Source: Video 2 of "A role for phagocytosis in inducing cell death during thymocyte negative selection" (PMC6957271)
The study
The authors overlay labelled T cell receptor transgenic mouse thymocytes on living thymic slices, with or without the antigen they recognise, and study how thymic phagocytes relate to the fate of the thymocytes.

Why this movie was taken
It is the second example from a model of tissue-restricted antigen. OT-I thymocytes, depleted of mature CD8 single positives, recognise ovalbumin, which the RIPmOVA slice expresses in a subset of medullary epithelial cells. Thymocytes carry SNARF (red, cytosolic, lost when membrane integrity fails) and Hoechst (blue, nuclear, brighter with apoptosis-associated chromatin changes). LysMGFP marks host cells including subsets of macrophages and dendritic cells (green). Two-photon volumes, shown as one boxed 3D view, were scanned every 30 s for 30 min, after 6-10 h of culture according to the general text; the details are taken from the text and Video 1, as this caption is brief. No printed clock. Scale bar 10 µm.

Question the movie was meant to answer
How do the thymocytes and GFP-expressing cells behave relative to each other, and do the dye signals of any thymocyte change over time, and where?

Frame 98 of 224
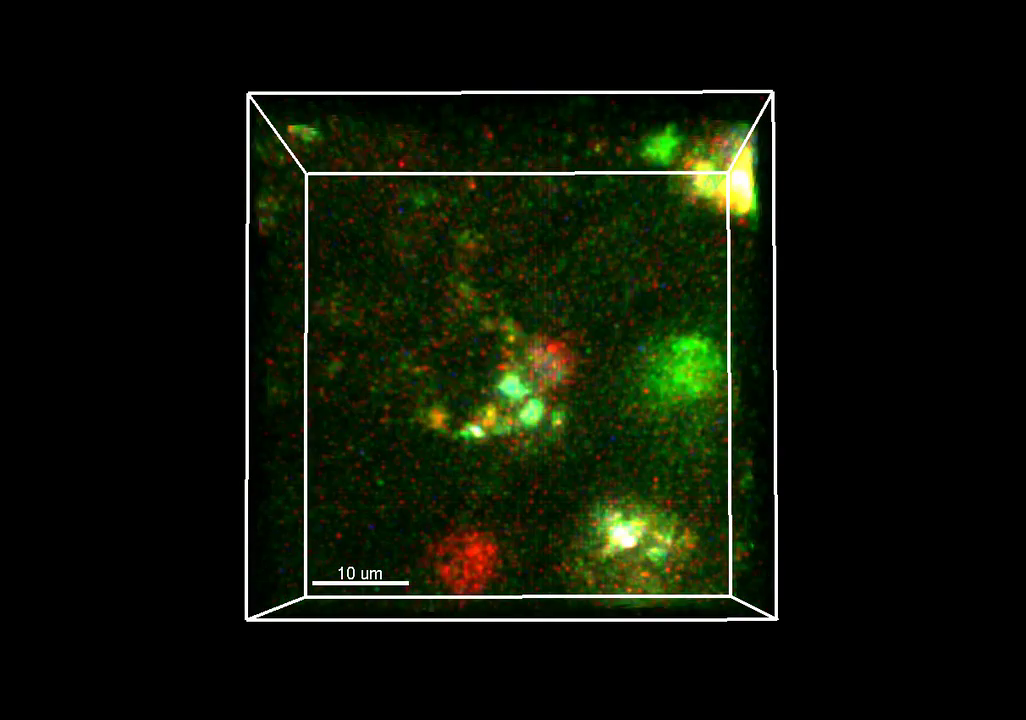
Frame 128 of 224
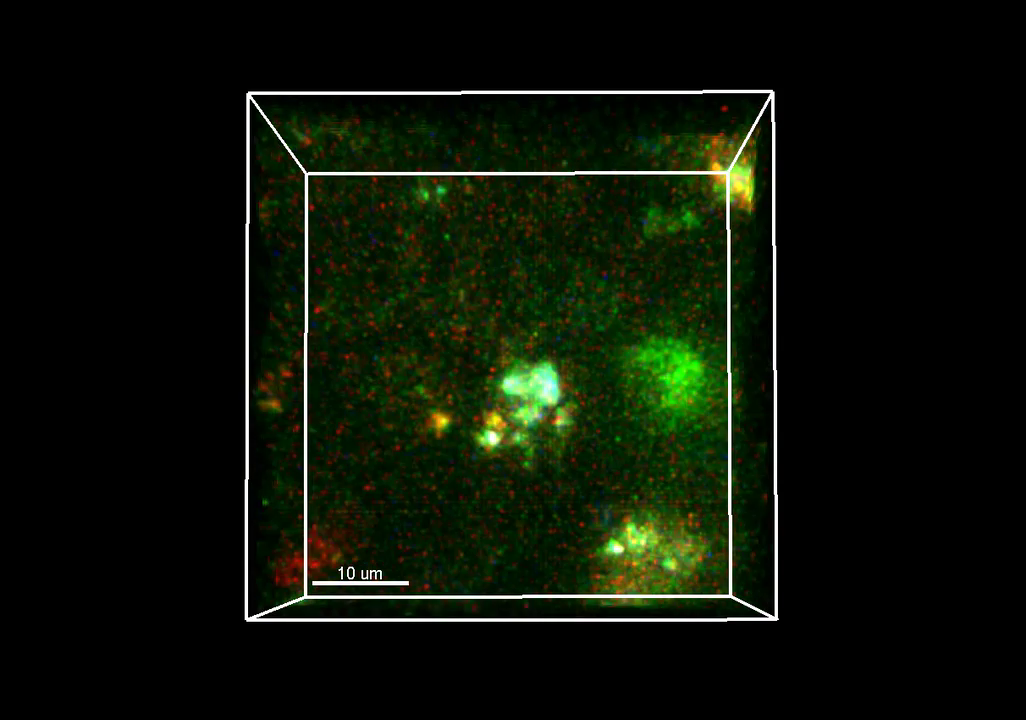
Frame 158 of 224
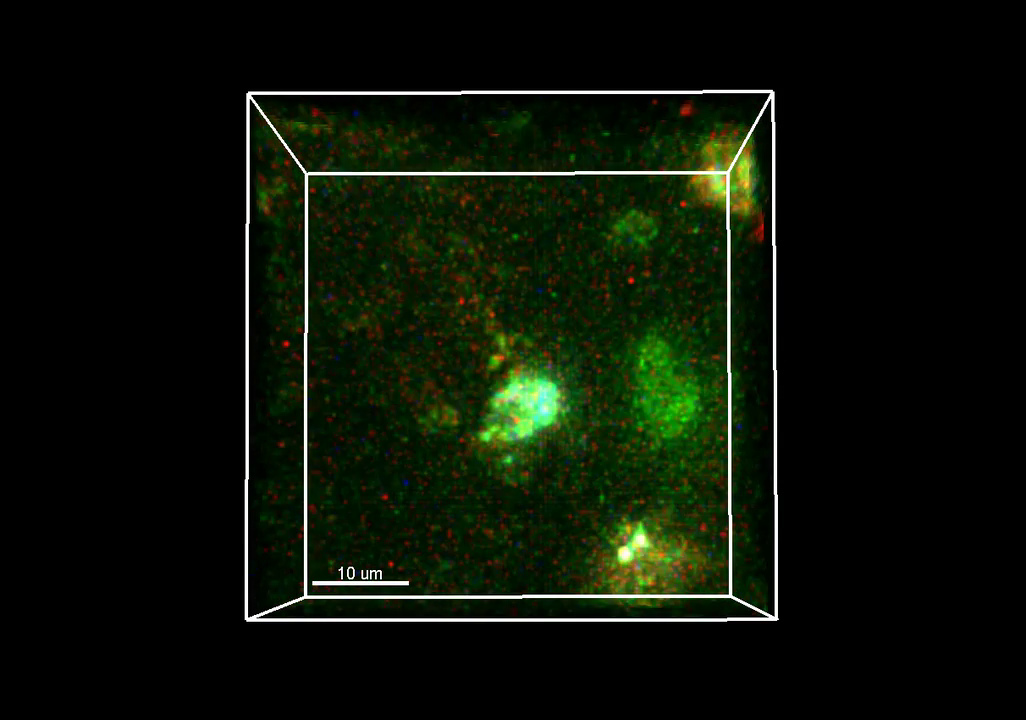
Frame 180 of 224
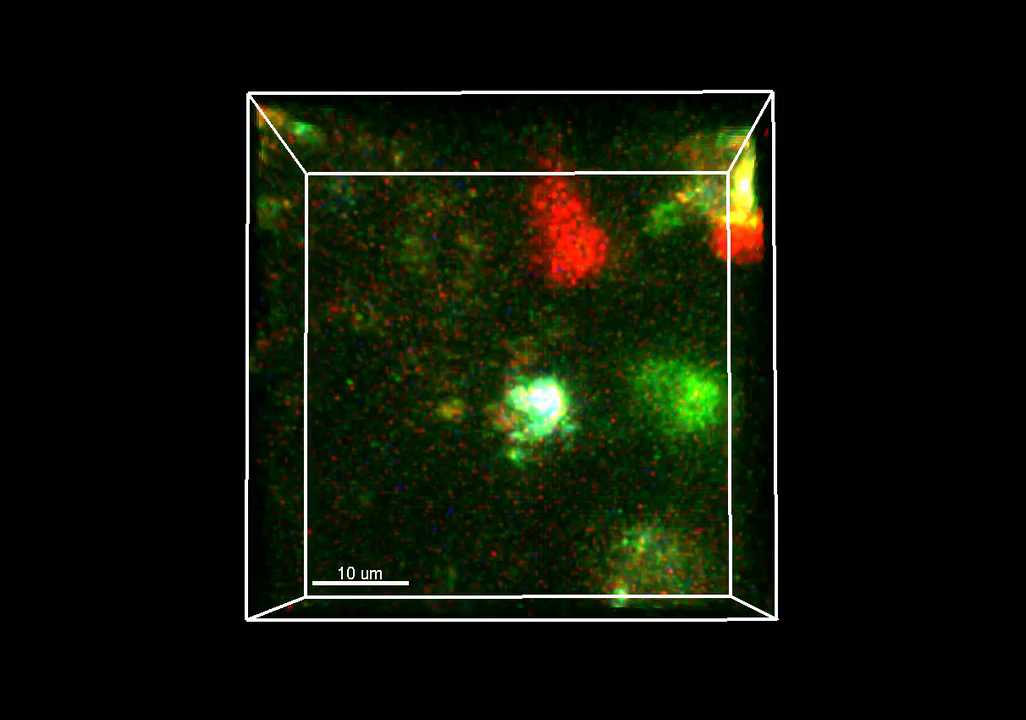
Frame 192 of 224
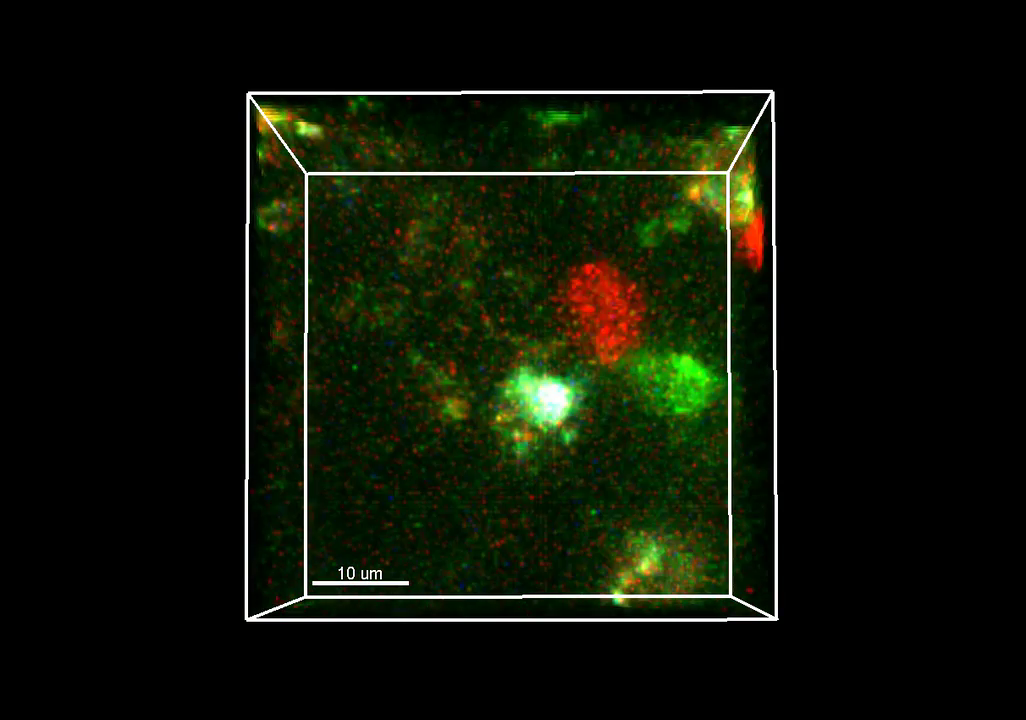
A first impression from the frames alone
SNARF disappearance might report phagosome acidification or degradation rather than a leaky membrane. As the SNARF signal falls, the same place gains signal in the GFP and Hoechst channels, then becomes white, with signal in all channels, by 139-165. Dye leakage alone does not predict a later return of red-channel signal. SNARF dyes are known to be pH sensitive, with emission shifting to shorter wavelengths in acid. An intact thymocyte taken into an acidifying phagosome could therefore change colour before its membrane fails. Spillover from bright Hoechst or autofluorescent lysosomes fusing with the phagosome are competing explanations.

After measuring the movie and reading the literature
Dying thymocyte's red dye shows no return
In two of two filmed deaths, a thymocyte touching or inside a phagocyte lost its red dye and turned white minutes later, but the red in the white body was no more than other white material carries at the same blue level, so it looks like colour mixing, and whether the dye first leaked, was digested or was dimmed by acid is untested.

What decides the question could not be tested: there is no SNARF pH calibration, acidification blocker, pH-insensitive dye or emission spectrum. What can be tested is the argument used, that red comes back and so leakage is a poor explanation.

The colour sequence is real in this one cell. The movie has 60 true time points. A SNARF-rich body beside the central phagocyte fades over about three minutes around frames 83-105 and becomes white at frames 128-139. The large blue rise comes about four minutes after red has half fallen; only green rises while red is falling, as the body lies over a GFP-positive phagocyte. So the observation is partly confirmed.

The returning red is not a return of SNARF above background. At equal blue, in unsaturated pixels, the core was redder than an independent white speck in 13 of 13 time points before the fall, and in 0 of 7 testable white-phase time points after; the right-hand rim gave 0 of 17. Rim red and blue vary together (r = 0.95). In Video 1, the only other movie, the same event gave 14 of 14 before and 0 of 37 after, with white about two minutes after the half-fall. Two of two events therefore agree. Spillover from very bright Hoechst through 495 and 560 nm dichroics, with clipping, is the likely cause. That is inferred: the test shows the colour of ordinary white material, not its chemistry, and some results do not fit one fixed ratio (5 of 7 core points lie below the speck; Video 1 lies a little above the reference median).

Why SNARF disappears is open. Membrane failure is the authors' reading and I favour it. Against it, I saw no spreading red halo, though that test is weak, and the loss precedes the blue jump, where the 2013 paper calls the two changes coincident. Against a pure acid colour shift, both SNARF emission peaks, 586 and 636 nm, lie above 560 nm and cannot make blue. Acid dimming or digestion remains possible.

The sequence itself is printed in Figure 2b; Author response image 2 adds only cell depletion. The nearest paper, PMC3660248, uses the same assay in 31 deaths. Acidification of live engulfed cells is known in flies. What is left is a small lag seen in two events and a fair but untested caution about the dye.

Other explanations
(1) Acid dimming or colour shift of SNARF in an intact engulfed cell, about 15% for the fall. For: loss precedes the blue jump; no halo; green at matched blue rises as red falls, 111 to 168. Against: acid and basic emission maxima 586 and 636 nm both pass the 560 nm dichroic, so a shift alone should stay mostly red, and it cannot give signal below 495 nm; the body sits over a GFP+ phagocyte, which explains green. Lower acid brightness stays possible. Which SNARF derivative was used is not stated.
(2) Digestion of the dye or its carriers inside the phagosome, about 15%; not separable from leakage here.
(3) Bleaching, focus or overlap of two bodies in projection, about 10%. For: eye-set positions at f98-124; lower-right and yellow reference objects decline slowly. Against: body stays visible in blue; the cleaner Video 1 event repeats the order.
(4) Autofluorescence rather than Hoechst makes the white colour, about 20%. For: debris with a different green:red ratio exists (lower right 140:121 v body 208:109), and the core has less red than the speck at equal blue in 5 of 7 time points, so spillover ratios are not identical between bodies. Against: the blue body is already faintly visible in the red phase.

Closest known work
Nearest: PMC3660248 (opened), same laboratory and dye pair; death scored by SNARF drop plus Hoechst rise; 31 of 31 deaths in contact with LysM-GFP cells; engulfment before permeabilisation; lysosomal DNases suggested. Left as new here: only the 2-4 min lag between SNARF loss and the blue jump, in 2 events, and the absence of red excess in the white body.
PMC9205596 (opened): live Drosophila germ cells acidified before DNA fragmentation, by LysoTracker; same idea, different organism, probe and time scale.
PMC11024195 (opened): epHero, an acid-sensitive cytosolic reporter of efferocytosis; not SNARF.
PMC4996429 (opened): carboxy-SNARF-1 emission 586 and 636 nm.
PMC4246133 (abstract only): green-emitting form of Hoechst 33258 after UV or strong acid.
PMC7609743 (opened): no match for SNARF.

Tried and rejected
Automatic tracking failed at f98-109. Halo test for leakage: no halo found, but I had no positive control, so it counts only weakly against leakage. The first matched-blue test mixed in older lobes; repeated on core and right rim. Measurements against my reading: green at matched blue rises 111 to 168; white core is redder-poor than the speck in 5 of 7 time points, so one spillover ratio does not fit all bodies; in Video 1 white-phase red is above the reference median early (86 v 57, 107 v 71) though never above its 90th percentile; upper-left specks in Video 1 are dim and variable, 62+-33. Global flicker: |r|<=0.34 for background and green cell, -0.42 to -0.58 for the lower-right phagocyte, 0.24-0.54 for the upper-right mass.

